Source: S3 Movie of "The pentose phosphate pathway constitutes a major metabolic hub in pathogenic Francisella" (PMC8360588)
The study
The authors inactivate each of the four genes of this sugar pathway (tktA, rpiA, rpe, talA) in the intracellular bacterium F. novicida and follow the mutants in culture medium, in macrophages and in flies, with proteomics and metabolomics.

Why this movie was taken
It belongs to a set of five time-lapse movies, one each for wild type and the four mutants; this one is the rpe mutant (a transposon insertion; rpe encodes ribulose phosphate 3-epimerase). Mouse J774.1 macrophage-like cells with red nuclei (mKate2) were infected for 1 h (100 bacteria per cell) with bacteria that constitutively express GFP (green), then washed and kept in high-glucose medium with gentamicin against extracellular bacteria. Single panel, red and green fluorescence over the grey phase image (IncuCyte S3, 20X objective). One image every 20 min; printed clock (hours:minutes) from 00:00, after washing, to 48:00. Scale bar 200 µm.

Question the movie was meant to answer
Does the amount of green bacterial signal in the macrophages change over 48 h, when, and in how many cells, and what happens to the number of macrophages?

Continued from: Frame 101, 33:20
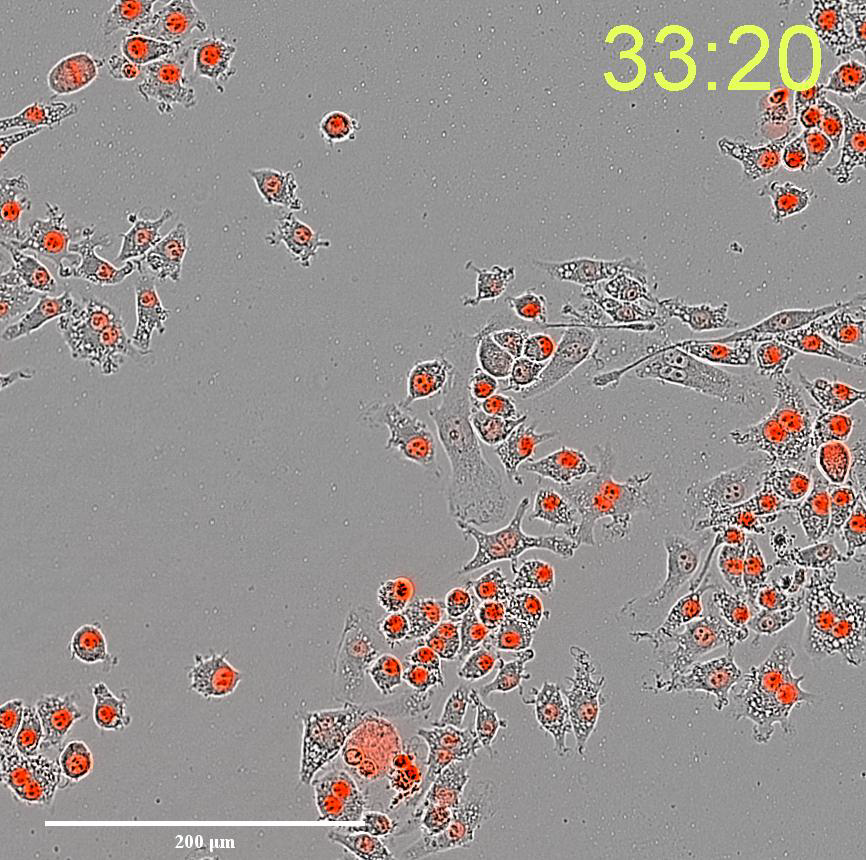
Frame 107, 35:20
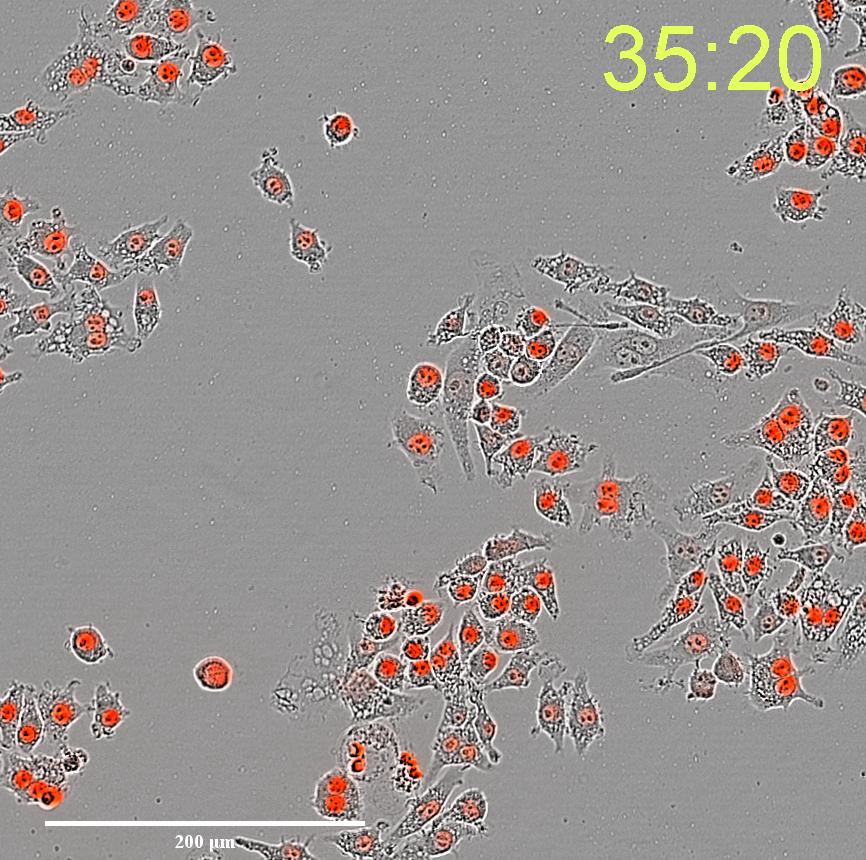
The macrophages are still dividing, but deaths are becoming more noticeable, and the *rpe* mutant stays almost undetectable: one faint GFP speck appears at 35:00 in the macrophage next to the central binucleate cell. A spread, weakly mKate2-positive cell above the lower central knot rounds up by 34:20 and divides by 35:00. Another at the lower edge of the right-hand cluster goes from round to two daughters between 35:00 and 35:20. The count is about 125-135, including edge traffic.

The swollen cell in the lower central group was dying, not in mitosis: its diffuse mKate2 drains away over about an hour, leaving a pale body with compact bright remnants. A second bubble of mKate2 swells from the compact neighbour at 33:40 and fades within 40 min. Both suggest membrane rupture. The large flat cell left of the knot bears big blisters or vacuoles by 35:20, so it is either heavily vacuolated or starting to die, and a rounded cell at lower left blebs and shrinks. None of these shows GFP, so crowding, polyploidy or ordinary turnover are likelier causes than bacterial load.

The binucleate cell at upper left flattens by 33:40 without separating, so re-entry into mitosis does not always yield daughters.

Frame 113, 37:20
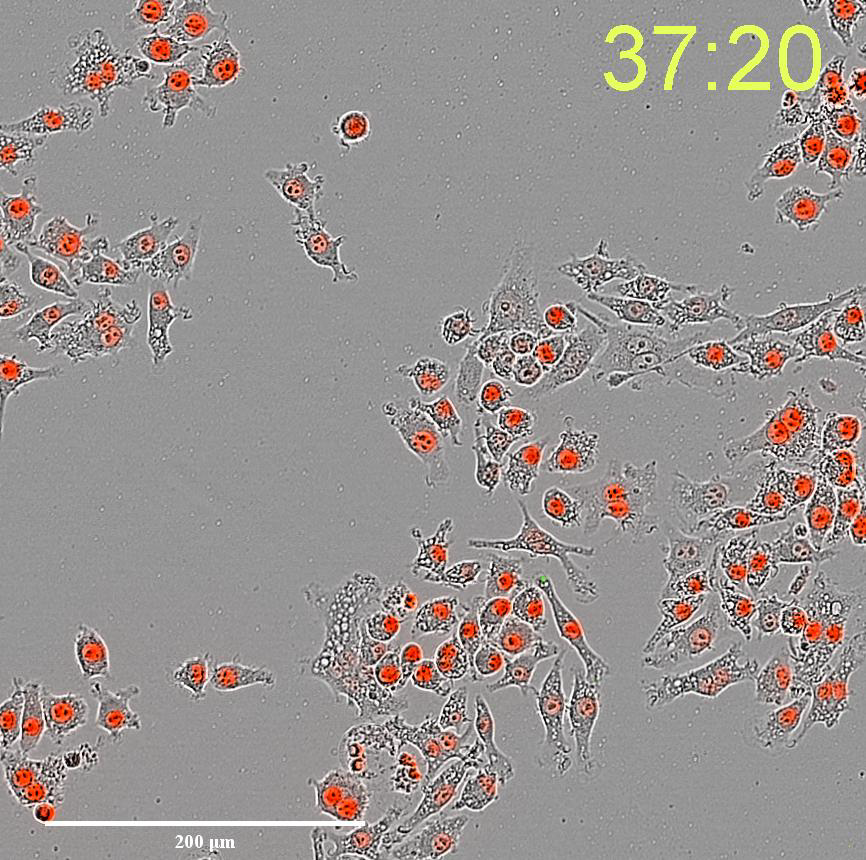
The macrophages keep dividing, while *rpe* mutant bacteria rise above the detection limit in a host whose lineage carried them from the start. An elongated macrophage leaving the right side of the lower central group shows a GFP speck at its upper tip from 36:00, and a second at its opposite end at 36:40-37:00. This cell is one daughter of the division at 22:20, whose mother still held faint specks; its sister is the cell that crawled up to the central pair. Survivors inherited below detection are therefore the simplest source, though late uptake is not excluded. Two separate specks suggest a few bacteria or small clumps, not yet an expanding population.

The binucleate cell at the bottom of the right-hand cluster becomes a giant sphere with diffuse mKate2 at 36:00 and splits into at least three bodies by 36:20. Nucleated cells spread there by 37:20, strengthening the case for multipolar mitosis. Ordinary divisions finish by 35:40 at lower left and 36:00 beside the upper knot. The count is about 130-140, including edge traffic.

The blistered flat cell left of the lower knot retracts, then respreads as an intact, heavily vacuolated macrophage.

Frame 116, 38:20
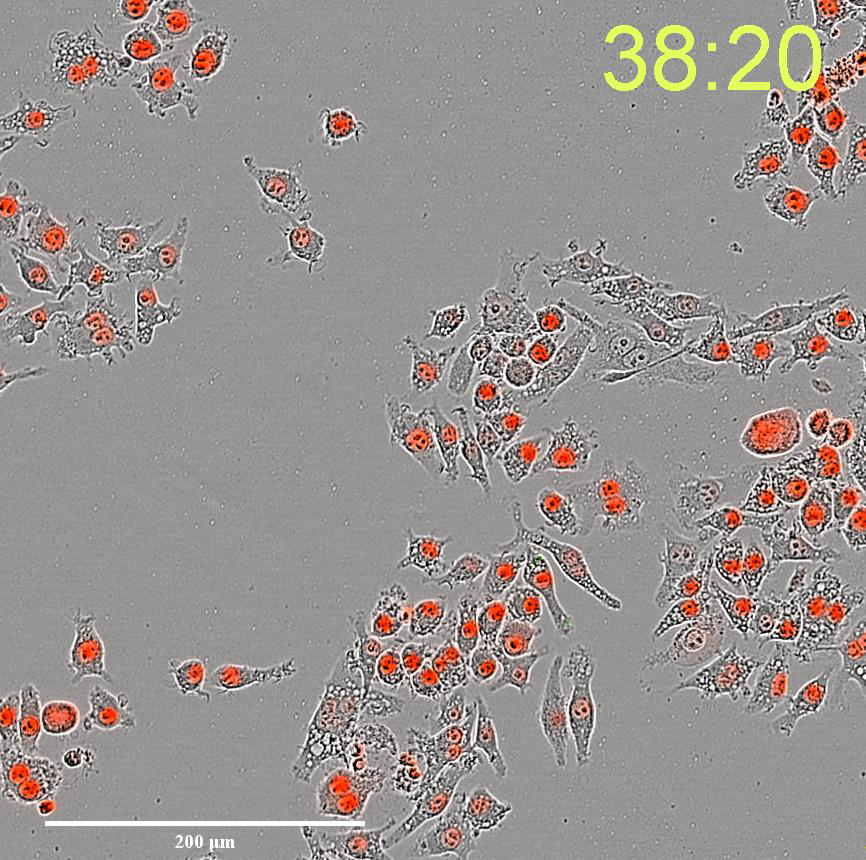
The macrophages keep cycling, and the one clearly GFP-positive cell keeps bacteria at both its ends. In the elongated macrophage beside the lower central group, the tip speck and the speck near the opposite end, first seen at 36:40, both remain at 38:00-38:20. Their summed GFP does not rise over this hour, so the bacteria persist or move within the cell rather than visibly multiplying. The load stays tiny, and the *rpe* mutant is not expanding across the culture.

At the top of the right-hand cluster, the broad binucleate macrophage keeps two nuclei until 38:00, then becomes a giant ovoid with diffuse mKate2 by 38:20, probably entering mitosis. Its neighbour is round with diffuse mKate2 at 38:00 and two small daughters 20 min later. A lower-left cell has also rounded up.

A pale macrophage at lower right is ringed by a faint mKate2 halo at 38:20, probably the start of membrane leakage. At the upper right edge, one cell shows coarse, broken mKate2, a probable death. Neither shows GFP. The count remains about 130-140.

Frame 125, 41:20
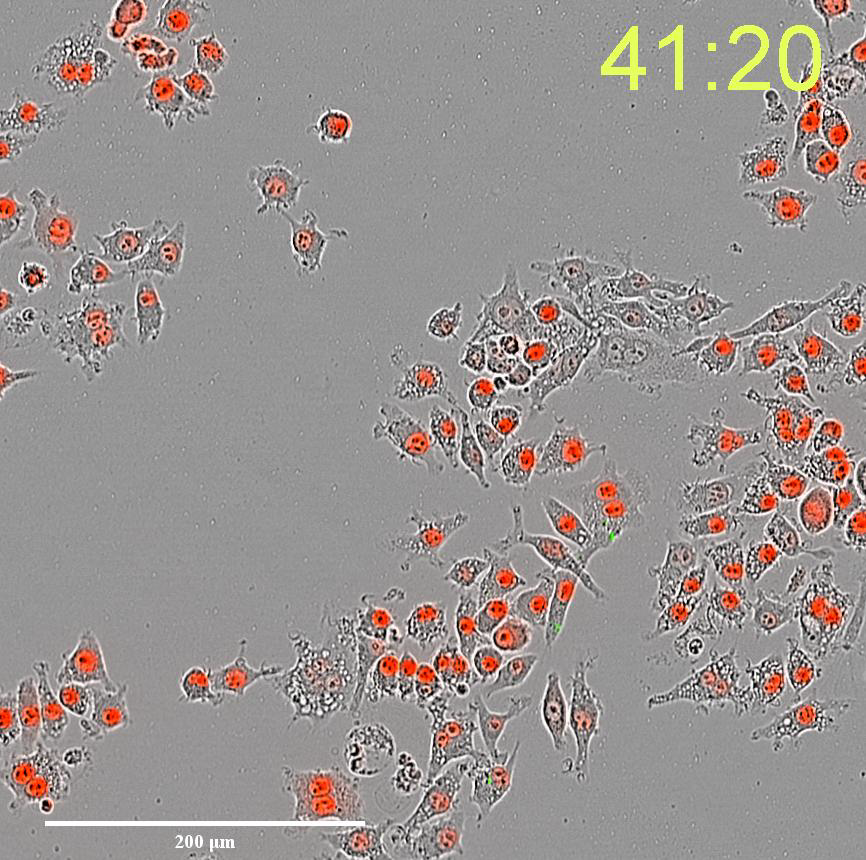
The macrophages hold at about 130-140, with divisions now partly offset by deaths, while the surviving *rpe* mutant bacteria begin to increase and probably pass between cells. Summed GFP rises roughly fivefold from 38:20 to 41:20, though it fluctuates between frames. At 40:20 the lower end of the elongated GFP-positive macrophage touches a cell at the bottom of the lower central group, and that cell carries specks from 40:40. At the other end, a bright clump in its tip touches a weakly mKate2-positive stellate cell at 40:40. Specks lie in that cell at 41:00. At 41:20 the clump is gone from the tip, and a bright speck sits in a process of the binucleate macrophage next to the stellate cell. Transfer by contact fits, as in trogocytosis of *Francisella* between live macrophages (PMC4786427), but no crossing is resolved, and bacteria already in the binucleate lineage are an alternative. The top cell of the group also shows faint specks at 40:40.

The giant ovoid macrophage becomes three-lobed at 38:40, then yields a separate cell and a multinucleate one, supporting multipolar mitosis with incomplete cytokinesis. Ordinary divisions finish at lower left and upper left.

A pale macrophage at lower right loses its mKate2 and collapses to a remnant by 38:40, suggesting lysis. Other ghosts appear in the left and lower central groups, without visible GFP.

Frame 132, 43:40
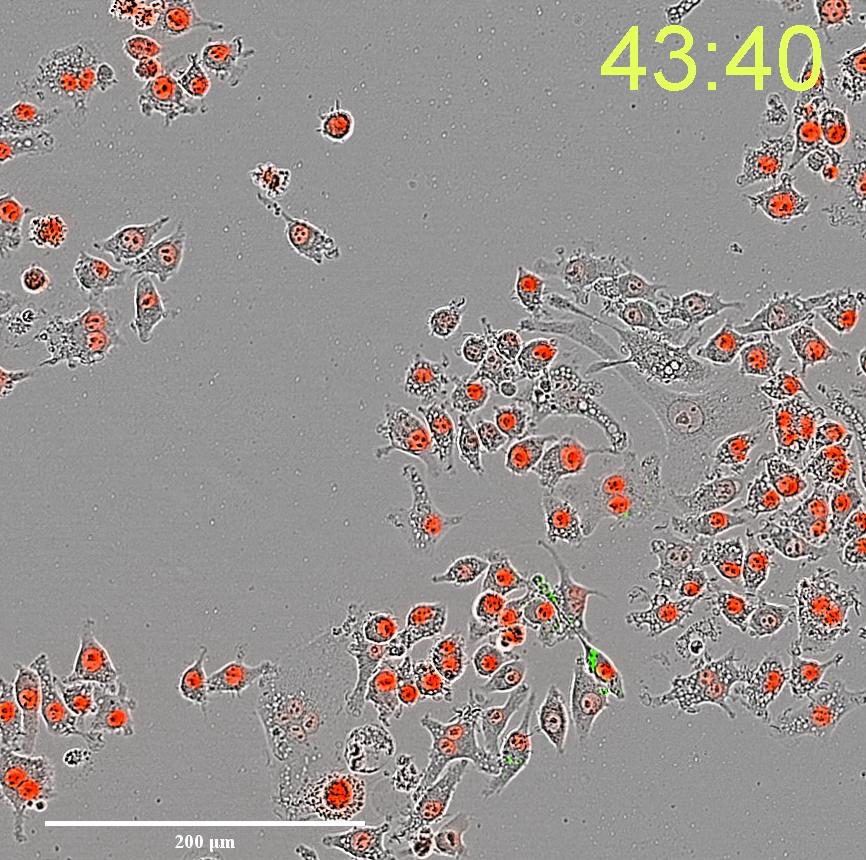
The *rpe* mutant now appears to be multiplying in one macrophage, while the culture as a whole still carries almost no detectable bacteria. The elongated host beside the lower central group holds scattered GFP specks at 42:00, denser patches by 42:40 and a bright mass beside its nucleus from 43:00. The host contracts around 43:00, which concentrates the signal, but GFP summed over the field triples from 41:20 to 43:40, and contraction alone would not add signal, so growth is likely. Why bacteria escape restriction here is unknown.

The host's long trailing process carries beaded GFP against neighbouring cells, so spread by contact is possible but not shown. The cell at the bottom of the group, in contact with the host again at 42:20, keeps its specks, while the binucleate macrophage shows only faint, intermittent ones.

Deaths accumulate elsewhere without visible GFP: cells in the left group, upper left and lower central group condense or bleb by 43:40, apoptosis-like. The large oval cell in the right-hand cluster divides by 42:00, and the count stays about 130-140.

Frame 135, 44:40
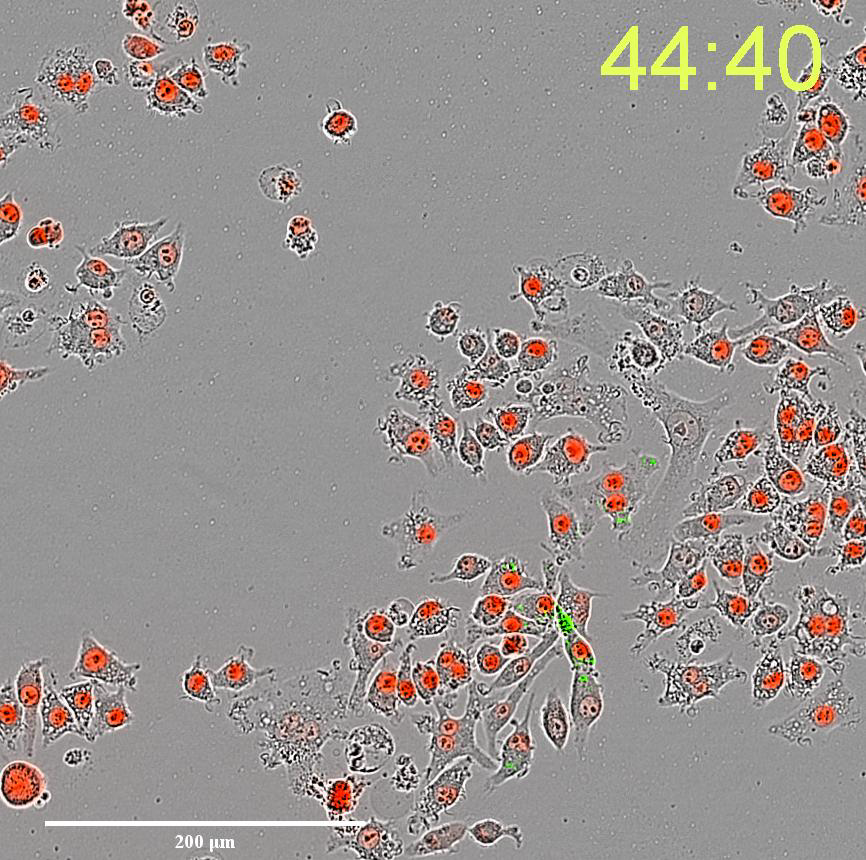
The *rpe* mutant is growing in one macrophage and probably seeding that cell's neighbours. GFP summed over the field nearly doubles from 43:40 to 44:40, most of it in the elongated host beside the lower central group. The GFP there also redistributes, as the beaded upper process shortens and its GFP gathers into a bright streak above the nucleus. The macrophage at the top of that group, without clear GFP at 43:40, carries specks from 44:00 onward. Such contact-dependent transfer fits trogocytosis, although no passage is resolved. The binucleate macrophage now has persistent, clearer GFP below its nuclei and at its far edge, suggesting slow growth or regrouped bacteria. Positive cells remain only a handful among about 130-140.

Deaths continue without visible GFP: a vacuolated macrophage above the large flat cell collapses and blebs by 44:20, an isolated elongated cell at upper left condenses, and one in the left group becomes a pale ghost. The lower-left binucleate cell rounds into a giant sphere with diffuse mKate2, probably entering mitosis.

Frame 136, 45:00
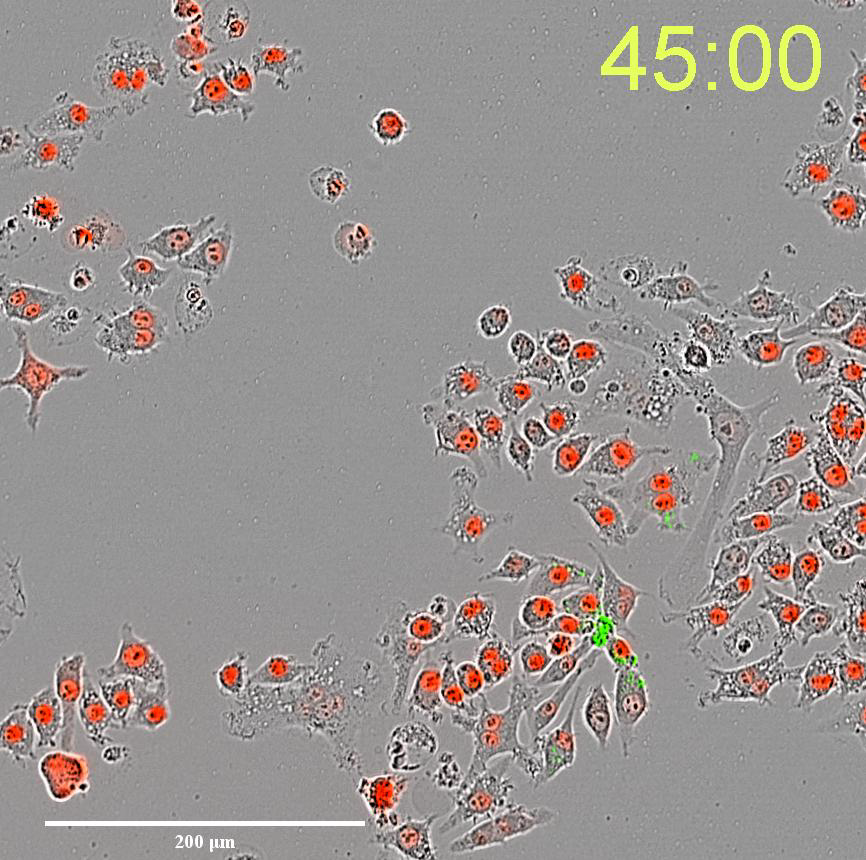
The *rpe* mutant stays concentrated in one elongated macrophage beside the lower central group, where its GFP mass has gathered from a streak in the upper process into a rounded clump just above the nucleus. The summed GFP rises by about half in 20 min, too fast for growth alone, so gathering of the bacteria as the host contracts, and a change of focus, probably contribute. Beaded GFP still lines the lower end of that cell, and the macrophages touching it at both ends carry scattered specks, consistent with seeding by contact, although no transfer is resolved. The binucleate macrophage is essentially unchanged.

The giant sphere at lower left becomes lobed, with mKate2 still diffuse, as expected if a polyploid cell is starting a multipolar cytokinesis; blebbing before death is possible.

Deaths continue without visible GFP. In the left group, a condensed cell swells with mKate2 leaking into a halo, suggesting secondary necrosis. The large vacuolated macrophage above the binucleate one is pale but still present, so it is not shown to lyse. The field itself has shifted sideways by about 30 µm, so counts cannot be compared across this step.

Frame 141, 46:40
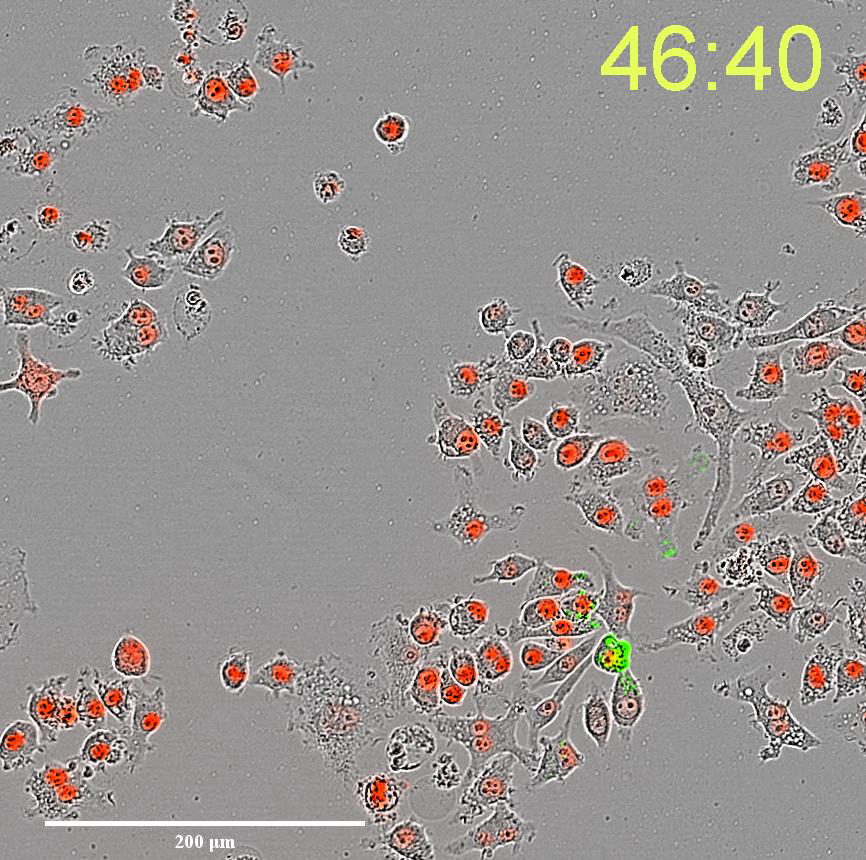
The *rpe* mutant now fills most of one macrophage, and that host is probably becoming stressed. From 45:40 the elongated cell beside the lower central group draws in, and by 46:40 it is round, with GFP packed around its nucleus and bulging at its margin. Contraction concentrates the signal, and GFP summed over the field rises only about a quarter since 45:00, so growth probably continues but more slowly, or is hidden where the signal saturates. Rounding could precede death or mitosis; lysis has not occurred. More specks appear in the touching macrophages above, and the cell below remains positive, strengthening the case for local seeding without showing transfer. The binucleate macrophage changes little, so detectable infection still involves only a handful of cells.

Elsewhere, a macrophage in the right-hand cluster rounds up by 46:20 and blebs into vesicles by 46:40, an apoptosis-like death without visible GFP. The lobed giant at lower left separates into three bodies by 45:20; these become spread, nucleated cells, one with at least two nuclei, favouring multipolar division with incomplete cytokinesis over death. The vacuolated macrophage above the binucleate one remains intact.

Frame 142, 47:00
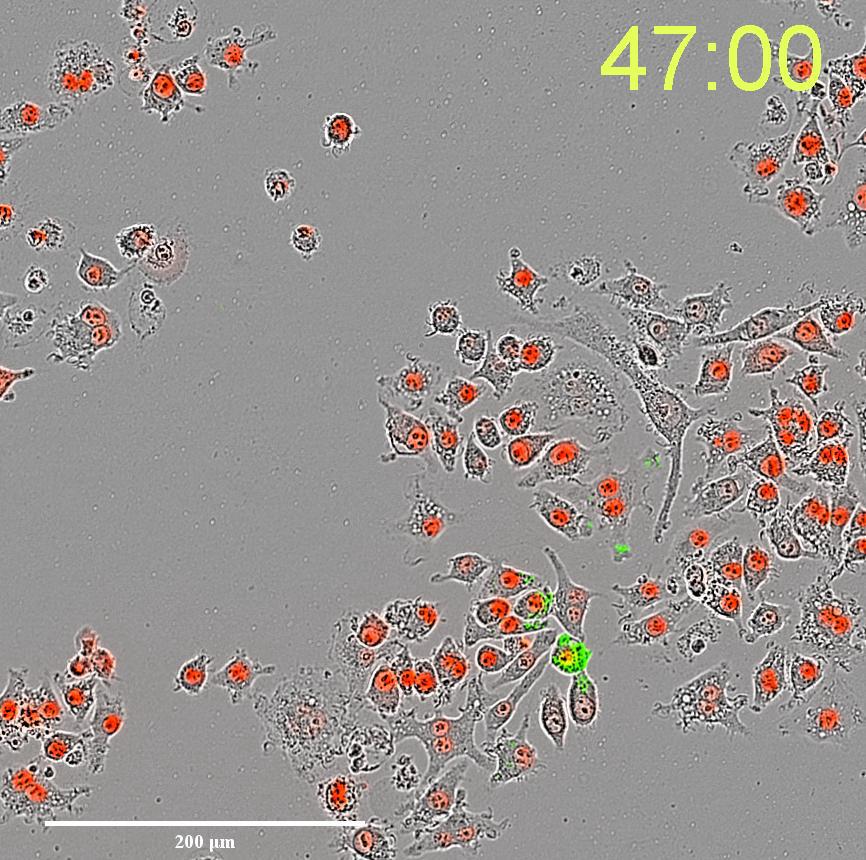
The *rpe* mutant stays packed in its one heavily loaded host, which remains round and unlysed. The cell's bumpy, vesicle-studded margin, with mKate2 still concentrated centrally within the GFP mass, makes stress more likely than mitosis, which should spread mKate2 through the body. The macrophages touching it above and below remain GFP-positive, with slightly clearer patches above; this fits local seeding or growth, but 20 min is too short to separate them. The binucleate macrophage is little changed.

Deaths elsewhere are fast. In the left group, two spread neighbours change within one interval: one condenses, while the other balloons into a pale disc with dilute mKate2, suggesting membrane failure and lytic death. Neither carries visible GFP, so bacterial load is not the evident cause. The blebbing cell in the right-hand cluster shrinks to a few vesicles, supporting death.

A round, diffuse-mKate2 macrophage at lower left splits into several mKate2-positive bodies, probably multipolar division, though fragmentation is possible. The field has moved back to nearly its framing before 45:00, and the count there is still about 130, so deaths and divisions roughly balance.

